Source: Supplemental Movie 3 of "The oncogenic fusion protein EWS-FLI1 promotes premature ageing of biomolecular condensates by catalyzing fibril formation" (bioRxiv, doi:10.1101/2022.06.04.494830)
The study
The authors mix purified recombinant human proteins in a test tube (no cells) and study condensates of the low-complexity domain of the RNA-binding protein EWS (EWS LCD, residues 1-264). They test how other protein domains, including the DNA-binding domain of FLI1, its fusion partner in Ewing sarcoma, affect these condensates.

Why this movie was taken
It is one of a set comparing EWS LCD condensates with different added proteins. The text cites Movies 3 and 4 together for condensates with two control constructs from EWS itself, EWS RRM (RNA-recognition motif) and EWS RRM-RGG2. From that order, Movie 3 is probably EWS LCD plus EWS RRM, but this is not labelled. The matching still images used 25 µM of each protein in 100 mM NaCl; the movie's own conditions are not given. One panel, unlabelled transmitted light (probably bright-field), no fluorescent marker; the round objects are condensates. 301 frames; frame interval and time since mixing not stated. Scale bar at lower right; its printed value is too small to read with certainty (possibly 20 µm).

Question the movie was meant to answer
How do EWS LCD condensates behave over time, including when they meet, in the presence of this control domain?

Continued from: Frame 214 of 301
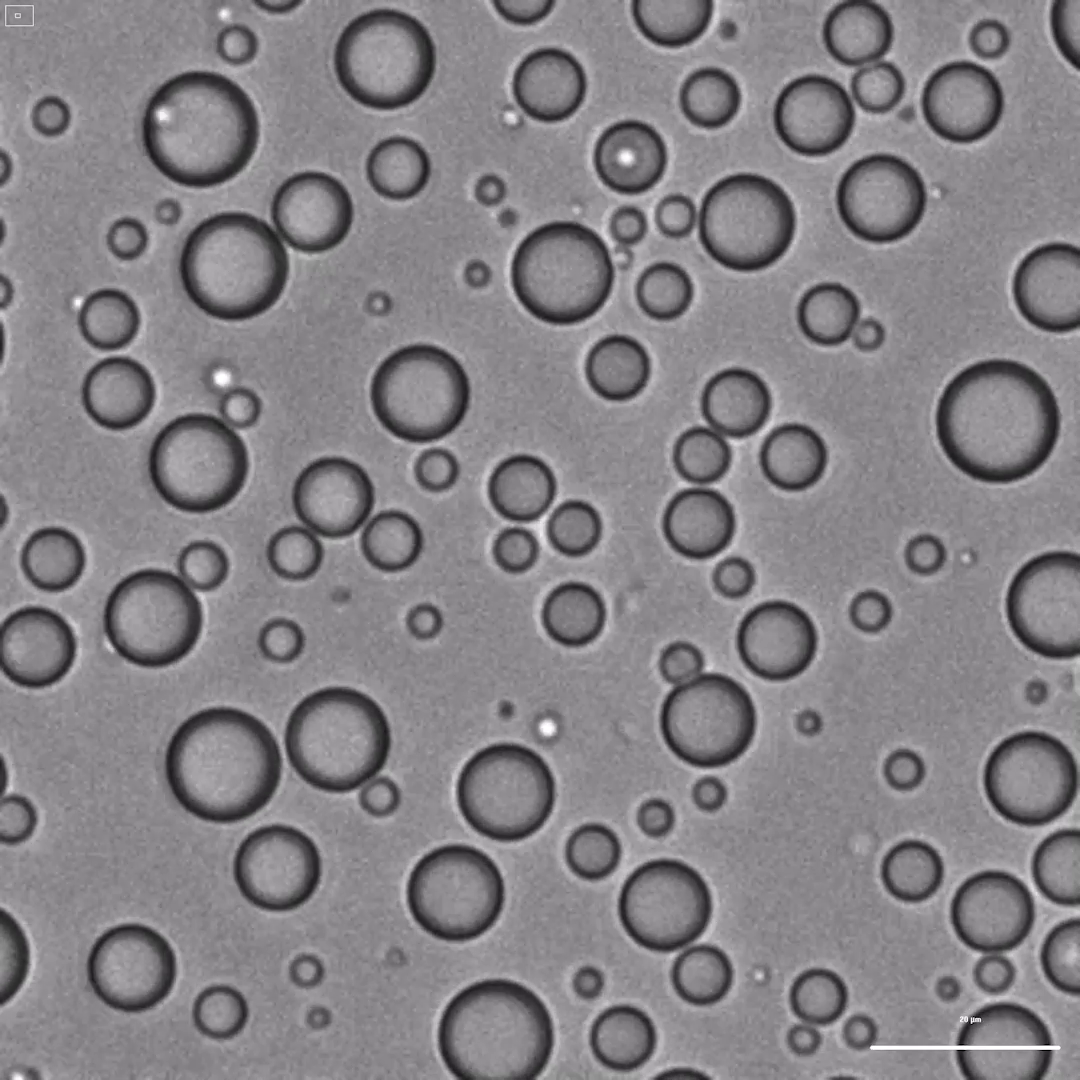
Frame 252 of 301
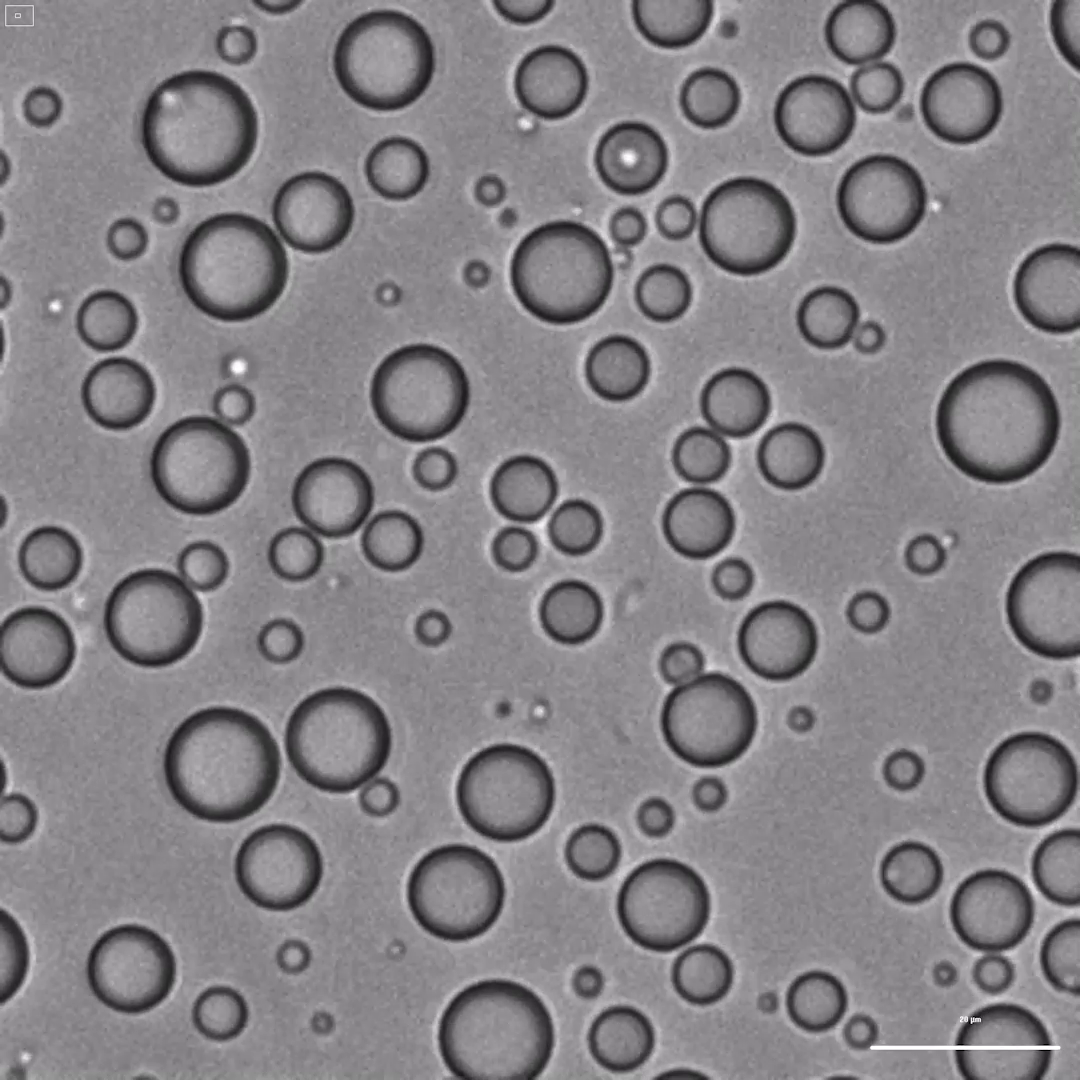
A medium-sized droplet absorbs the small one below it. The two are edge to edge with slightly overlapping outlines at frame 221, and at frame 222 there is a single round droplet. Its width has risen by about 7%, about what volume conservation predicts when the partner is roughly 0.6 times as wide, so sliding underneath or loss of focus cannot explain the change. No neck was caught, because joining and rounding took less than one frame.

The small partner had wandered up to the medium droplet, which itself had barely moved, and the product settles near the volume-weighted centre, close to the medium droplet's place. The contact had lasted tens of frames, so a long wait again ends in fast reshaping of a liquid dense phase, now for a somewhat larger partner.

A second small droplet close to the same neighbour remains separate, so contact is still hit or miss. A fainter, tinier droplet on the other side changes from bright to dark, probably by drifting into focus. Large neighbours stay round and unfused, leaving the barrier to their contact, and their fluidity, unresolved.

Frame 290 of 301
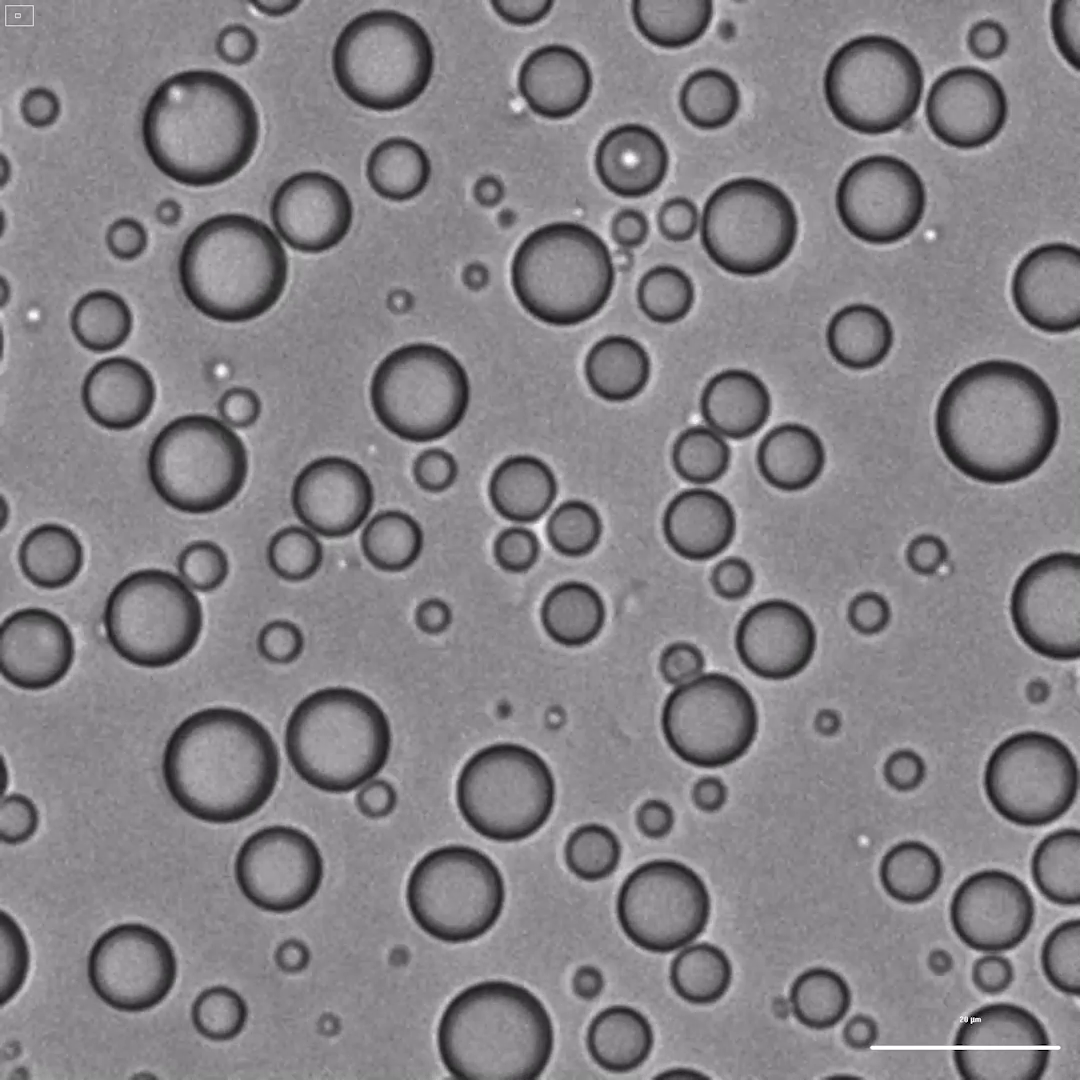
Two medium-sized droplets, each 6 to 8 µm wide, and the small one between them fuse into a single sphere, with the neck now visible: the dense phase is liquid for larger partners too. All three are separate at frame 272, about 135 frames after the upper droplet came up to the small one. At frame 273 those two have become one egg-shaped body, and by 274 it is round and lies against the third droplet. Contact holds until 278, frame 279 catches a broad, peanut-shaped neck, and frame 280 shows one sphere. Its width matches the summed volumes to about 1%, so overlap cannot explain the change.

The first fusion probably triggered the second: relaxing toward the small partner, the product shifted by about 5 µm and met the third droplet, and their film then broke within about five frames. Rounding took only one to two frames each time, as expected of a low-viscosity liquid with ample surface tension.

Elsewhere, between frames 260 and 261, a medium droplet absorbs its small neighbour and gains about 6% in width. Both products come to rest near the small partner's place, not the volume-weighted centre. In both cases the small partner had moved less than the larger one, so it was probably anchored to the floor and held the merged droplet. Most other close pairs remain separate, so contact, not fluidity, still limits coarsening.

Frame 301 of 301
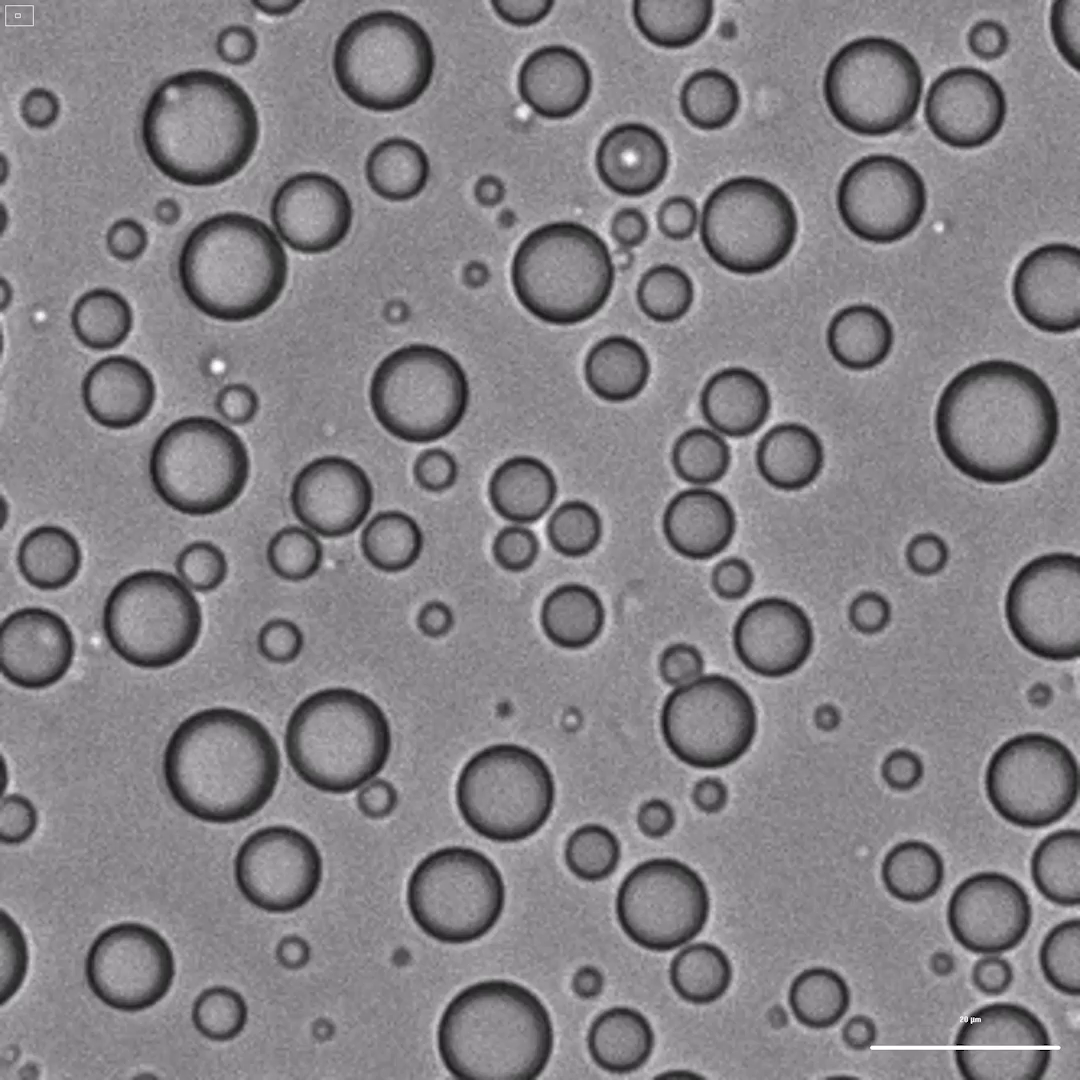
The condensates end the movie mostly in the slow pre-contact stage: no medium or large pair merges in these last 11 frames, and sizes hold steady. One more small merger is likely. A tiny body at the rim of an isolated small droplet switches between bright and dark from frame 290, probably by bobbing through focus, still bulges from the rim at frame 299 and is gone at 300. The small droplet is then round and about 4% wider than before the contact, so it has probably absorbed the body, although only two frames follow. Another bright speck beside a medium droplet has turned dark, again probably through focus.

Across the movie, merged droplets were round again within one to two frames, so EWS LCD stays liquid with this probable RRM control, in droplets up to about 8 µm before fusion. Most neighbours, including the large overlapping pairs, never joined. Most droplets also kept their places, so coarsening is probably limited by film rupture together with adhesion to the floor, which keeps neighbours from being pushed together. The very largest droplets' fluidity remains untested.

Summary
EWS LCD chains, held together by weak, reversible contacts, form a protein-dense liquid. Phase separation is already well advanced at frame 1, with round droplets up to roughly 12 µm wide. Most droplets keep their places; only about 16 of 78 that could be followed wander, mainly the tiniest, and equally small ones stay still, so many probably adhere to the floor. Of 17 close pairs at the start, 14 are still side by side at the end, two have lost members to fusion and one has moved slightly apart. Fusion is rare, about 11 events. Tiny droplets are absorbed at frames 23–24, 51–53, 87–88, 89–90 and 144–145, probably also at 151–152 and 299–300; in each, the survivor gains width as the partner vanishes. Small partners are taken up at 221–222 and 260–261. Between 272 and 280 three droplets become one sphere of matching total volume. Elongated bodies at frames 52 and 273 and a neck at 279 are round by the next frame. Droplets that do not fuse hold their size. The system is limited by contact: waiting lasts from about 5 to over 130 frames, and reshaping takes one to two.

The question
The movie answers this largely. With this probable EWS RRM control, condensates behave as liquids: when dense phases join, droplets up to about 8 µm relax to spheres within one to two frames. Frames 272–280 show this best, supported by 51–53, 221–222 and 260–261. Most close neighbours, including the large overlapping pairs, remain separate from frame 1 to 301. This does not show hardening, because they never visibly join. In one companion movie of the set (Movie 2), irregular and beaded bodies keep their shapes throughout, and in another (Movie 1) a fused droplet stays elongated for over 75 frames, so failure to round is visible when it happens. What those movies contain is not labelled, so the difference cannot be assigned to a partner domain. The very largest droplets are untested, viscosity cannot be calculated without the frame interval, and no label shows whether the RRM is in the droplets.

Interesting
1. Close droplets resist joining although their interiors flow. One tiny droplet touched and left a rim repeatedly before fusing by frame 88. A charged or protein-rich surface could stabilise the film between them, or floor adhesion could keep them from pressing together. Cold-formed condensates of the related FUS domain can also stay liquid yet sit side by side unfused (PMC8811844), but here some do fuse. I am sure of the delay, unsure of its cause. Varying salt and pushing pairs together with optical tweezers would separate the contact and relaxation steps.

2. The partner that moved less decides where the product rests. At frames 52, 261 and 273–280 it was the smaller one, and the merged droplet settled near its place; at 222 it was the larger one, and the product stayed close to it. Spots of adhesion on the floor would explain this. Confidence is moderate. Side-view imaging and different surface coatings would test it.

3. Tiny droplets persist beside much larger ones, with no ripening: the smallest third show no width change on average from start to end. Low protein solubility in the dilute phase, low surface tension or simply a short movie could explain this. The persistence is certain, the cause unknown. Fresh EWS LCD droplets without a partner recover almost fully after bleaching in under a minute but less after one to three days (PMC10634919), so longer timed imaging and FRAP with the partner present would show whether the liquid state lasts.

